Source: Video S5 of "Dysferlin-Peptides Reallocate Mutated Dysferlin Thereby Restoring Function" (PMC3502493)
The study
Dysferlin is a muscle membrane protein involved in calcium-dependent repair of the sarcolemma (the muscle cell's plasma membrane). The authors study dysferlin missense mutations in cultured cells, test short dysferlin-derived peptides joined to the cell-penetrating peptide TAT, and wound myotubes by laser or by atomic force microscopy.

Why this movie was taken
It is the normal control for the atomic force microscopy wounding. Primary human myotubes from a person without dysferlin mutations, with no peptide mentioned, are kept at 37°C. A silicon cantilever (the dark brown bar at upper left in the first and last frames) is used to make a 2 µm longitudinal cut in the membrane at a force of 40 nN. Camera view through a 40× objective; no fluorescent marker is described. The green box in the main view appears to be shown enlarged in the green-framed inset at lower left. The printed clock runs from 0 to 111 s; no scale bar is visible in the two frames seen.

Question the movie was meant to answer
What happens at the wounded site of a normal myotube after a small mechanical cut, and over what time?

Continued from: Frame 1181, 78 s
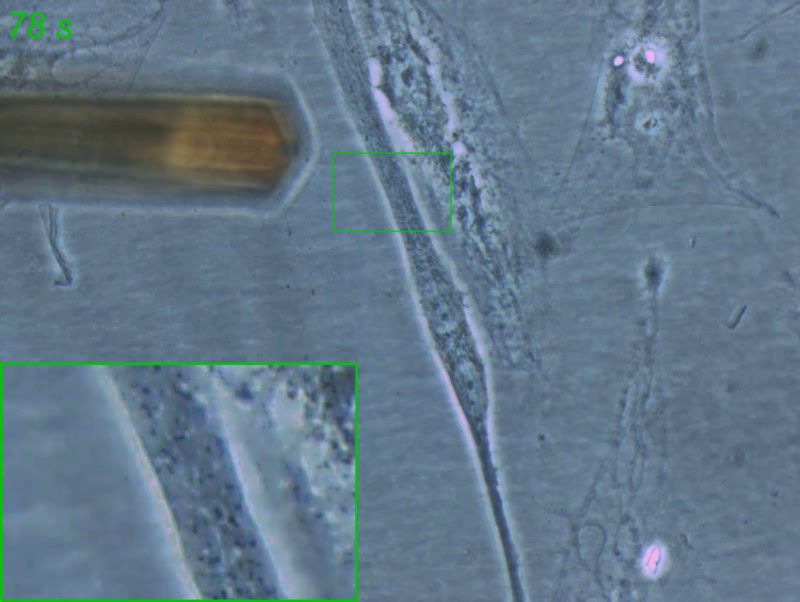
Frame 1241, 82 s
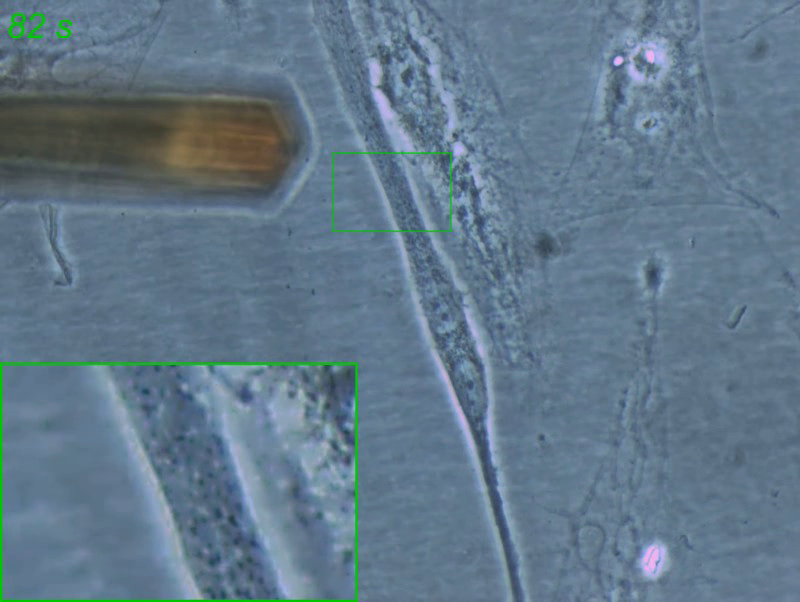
The myotube stays in the same stable state about 32 s after the second stroke. The borders of the loaded segment remain smooth and continuous, and neither the tail nor the nucleus-bearing stretch shortens or swells, so there is still no sign of delayed contraction or blebbing from a sustained calcium leak.

The granules only jitter over short distances, as expected for vesicles and mitochondria caged by the cytoskeleton. The smooth area near the far border persists and looks slightly clearer, but it does not spread or acquire a rim of granules. An organelle or local actin meshwork may be keeping granules out, and a small focus change could sharpen it. It therefore gives no timing for repair: if the sarcolemma was opened, sealing is either finished or continuing below what this contrast can resolve.

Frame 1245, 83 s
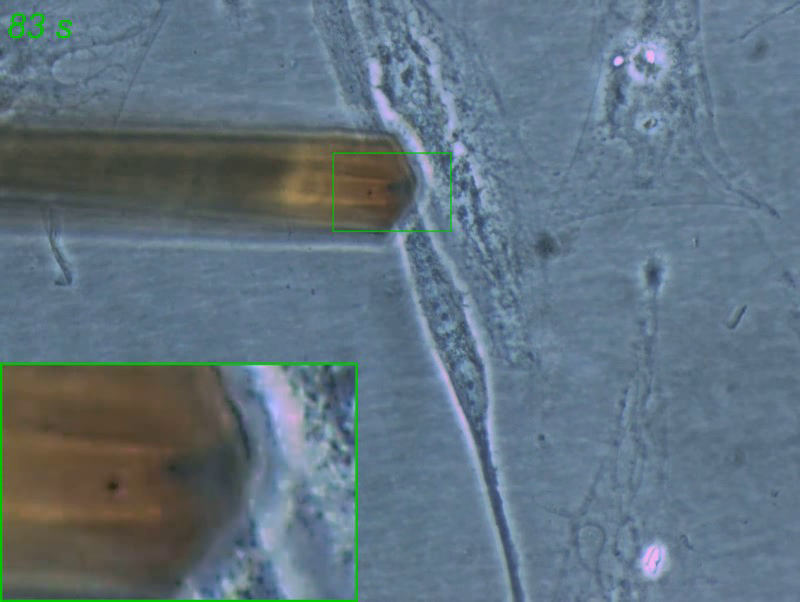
The myotube is being loaded a third time at the same segment. The cantilever reaches the near border and, within about a quarter of a second, comes into focus, covers nearly the whole width and stops, with the dark point that probably marks the tip over the same spot as in the two earlier strokes. The nucleus-bearing stretch, the tail and the borders beyond the lever hold still, so the load again stays within the small hidden patch. The bright curve round the lever end is its optical halo, not a bowed border, and so gives no measure of how stiff the cortex is.

The cell comes to this stroke with its outline unchanged by the first two, so neither left gross structural damage. That does not show that the sarcolemma was cut and resealed.

The contact site is hidden, and no bleb or spilled granules appear beside the lever. The recovery after the second stroke could be followed for only about 32 s, and any new tear restarts the timing.

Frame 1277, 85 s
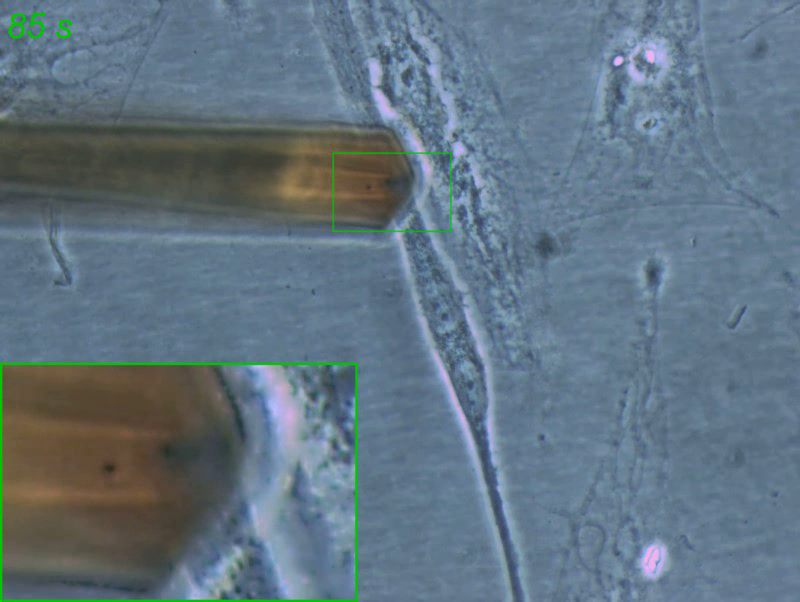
The myotube is held under a stationary tip for about a second, then stroked along its length for slightly less than a second, as in the two earlier strokes. The lever slides nearly as far as before, away from the taut tail, and the dark point beneath it follows the same track in the near half of the cell. The nucleus-bearing stretch and tail stay in place, probably because adhesions hold the cell while the tip shears its surface.

A little more granular cytoplasm is uncovered on the tail side, without blebbing, spilled granules or shortening. If the tip is tearing the sarcolemma, calcium is probably entering and recruiting dysferlin-bearing membrane and annexins, but the track is hidden. A tip slipping over intact membrane would look the same.

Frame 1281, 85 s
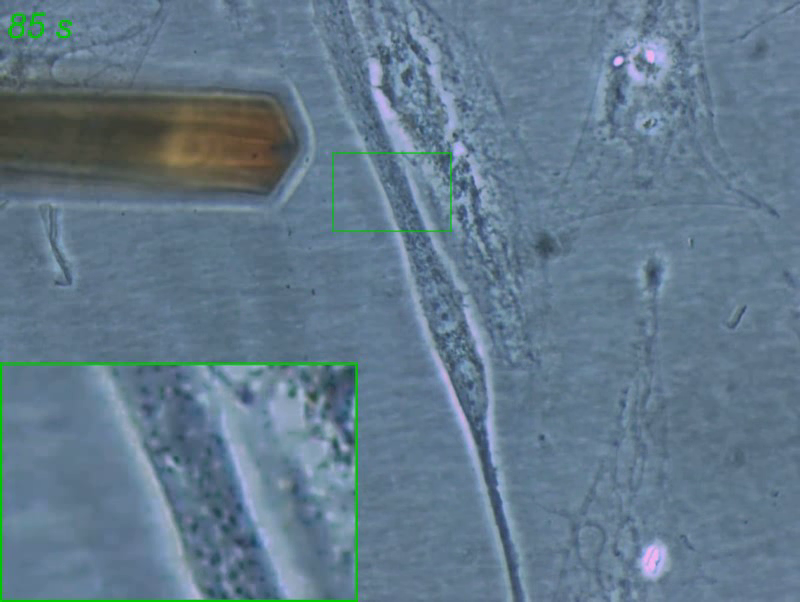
The myotube is uncovered a third time, and once more a small bright, irregular fleck lies at the tip site in the near half of the cell. It is visible while the lever is still retreating and stays put as the lever leaves, so it is not the lever's optical edge. At first it is about as bright as the mark after the first stroke and brighter than the one after the second. Three strokes have now each left a bright mark at the same spot, so a chance vesicle is an unlikely explanation for all of them. A nick, pucker or small protrusion of the sarcolemma is probable, though material moved by the tip could also do it.

The smooth area toward the far border was there before this stroke, so it is not new damage. Both borders are continuous and unchanged, without blebbing at the margin, spilled granules or shortening, and the tail and nucleus-bearing stretch have not shifted. If the membrane is open, calcium is entering now and vesicle fusion may be starting unseen.

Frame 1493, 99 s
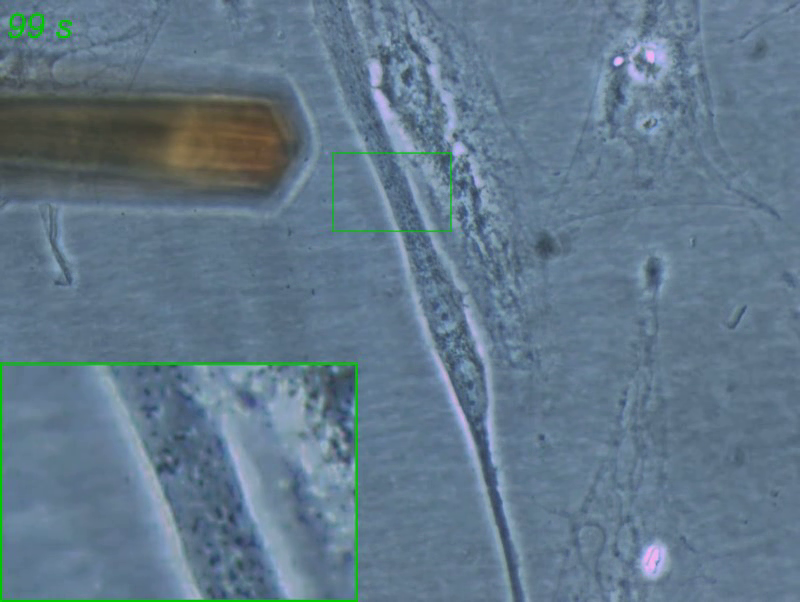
The myotube again keeps its shape, now about 14 s after the third stroke, while the fleck at the tip site fades quickly. Most of its brightness is gone within about a second and a half, and it is lost in ordinary texture by about 88 s. The third mark has thus faded much like the first two. This would fit a small tear or pucker closing, with dysferlin and annexins helping vesicles fuse, but a crease flattening explains it as well.

A slower change follows at about the same place. By 97 s a few dark granules sit close together in the near half of the cell, and they are still there at 99 s. They come some ten seconds after the fleck has gone and are about as dense as the granules there before any contact, so they are weak evidence for recruitment to a wound.

Both borders stay smooth, and the tail and nucleus-bearing stretch neither shorten nor bleb, so a large, lasting calcium leak remains unlikely.

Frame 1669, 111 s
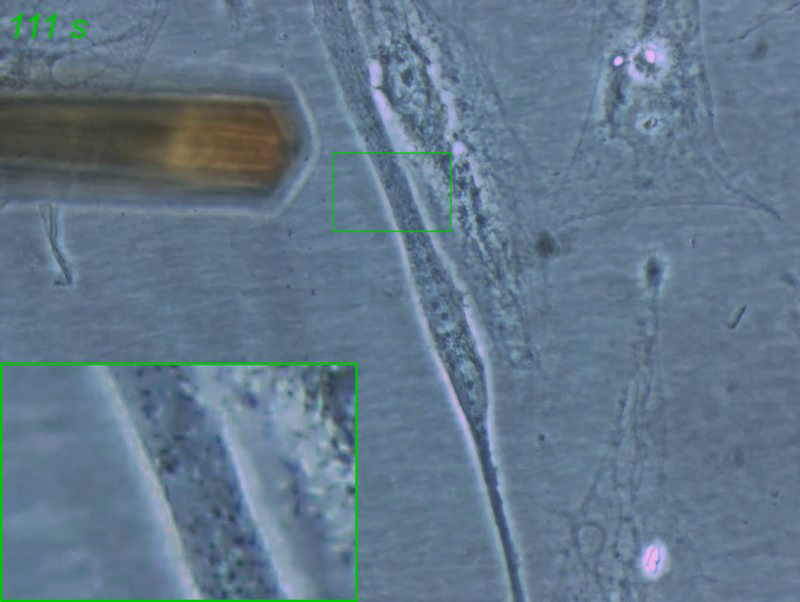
The myotube ends the movie in its resting shape, about 26 s after the third stroke, with one small local feature persisting. The dark granules that drew together in the near half of the cell by 97 s are still grouped there at 111 s, while granules around them keep shuffling. The group loosens and tightens slightly but neither grows nor spreads along the cell. Staying put for some 14 s suggests tethering, perhaps to cortical actin or at a sealed nick where calcium had drawn vesicles. A chance cluster caged by the cytoskeleton is as likely, since granules were about as dense here before any contact.

Both borders remain smooth, the tail and nucleus-bearing stretch neither shorten nor bleb, and no lasting bright mark remains at the tip site. This normal cell thus tolerates three strokes without visible lasting injury, as expected if dysferlin-assisted repair closes any cuts within seconds. The brief bright flecks are the only visible candidates for the wounds. Without a membrane or calcium marker, their fading cannot be equated with sealing.

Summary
The sarcolemma keeps out millimolar calcium. In muscle generally, a tear admits calcium, which drives vesicle fusion through dysferlin and patch assembly with annexins and MG53, while cortical actin and the dystrophin-linked scaffold bear the mechanical load.

This normal myotube was loaded three times at one segment, at about 3–5, 47–50 and 83–85 s. Each time the tip rested for about a second, then slid for about a second along the cell, over nearly the same short track. The nucleus-bearing stretch, the tail and the borders beyond the lever did not move. The bright curve around the lever end was its optical halo, so the movie shows no bending or recoil of the cell. After every stroke a small bright fleck lay on the tip's track, and each faded to near ordinary texture within about 1–1.5 s. A fainter point returned there at about 17–27 s. Over the following 42, 32 and 26 s the cell kept smooth borders, without marginal blebbing, shortening or spilled granules, and it ended in its starting shape.

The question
The movie answers this partly. A normal myotube carries a local bright mark after each stroke at 5, 50 and 85 s; the mark fades within a second or two and no injury spreads. This fits rapid resealing: calcium-triggered repair in other wounded cells can close the membrane within a few seconds (PMC3776555). In the companion movie of one dysferlin-mutant (p.L1341P) myotube without peptide, a bright spot instead grows over about ten seconds after the stroke, gains a dark rim and is still there at 152 s. The contrast suggests that lasting marks go with defective repair, but it is one cell each, of different shape. The fleck may be a pucker, nick, small protrusion or moved material, and no marker reports an opening or its closure. Its fading time is therefore not a measured repair time.

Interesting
1. A bright fleck appears at the same spot after all three strokes and fades in about 1–1.5 s. I am confident that it marks where the tip worked, less so that it is a membrane wound. FM dye or a calcium reporter imaged with the same stroke, in normal and calcium-free medium, would show whether entry begins and ends with it.

2. Granules group near the tip site from 97 to 111 s, some ten seconds after the last fleck has gone. This could be vesicle tethering at a sealed nick, but confidence is low, since granules were about as dense there before any contact. Labelled dysferlin, annexin and lysosomes, compared with non-cutting contact, would separate these.

3. Repeated strokes leave no visible cumulative injury. In other cells a second wound reseals faster than the first (PMC3413670). Here the three marks fade in roughly similar times with no clear speeding up, though their starting brightness differs. Dye entry measured after each stroke, in several normal and dysferlin-mutant myotubes, would test it.

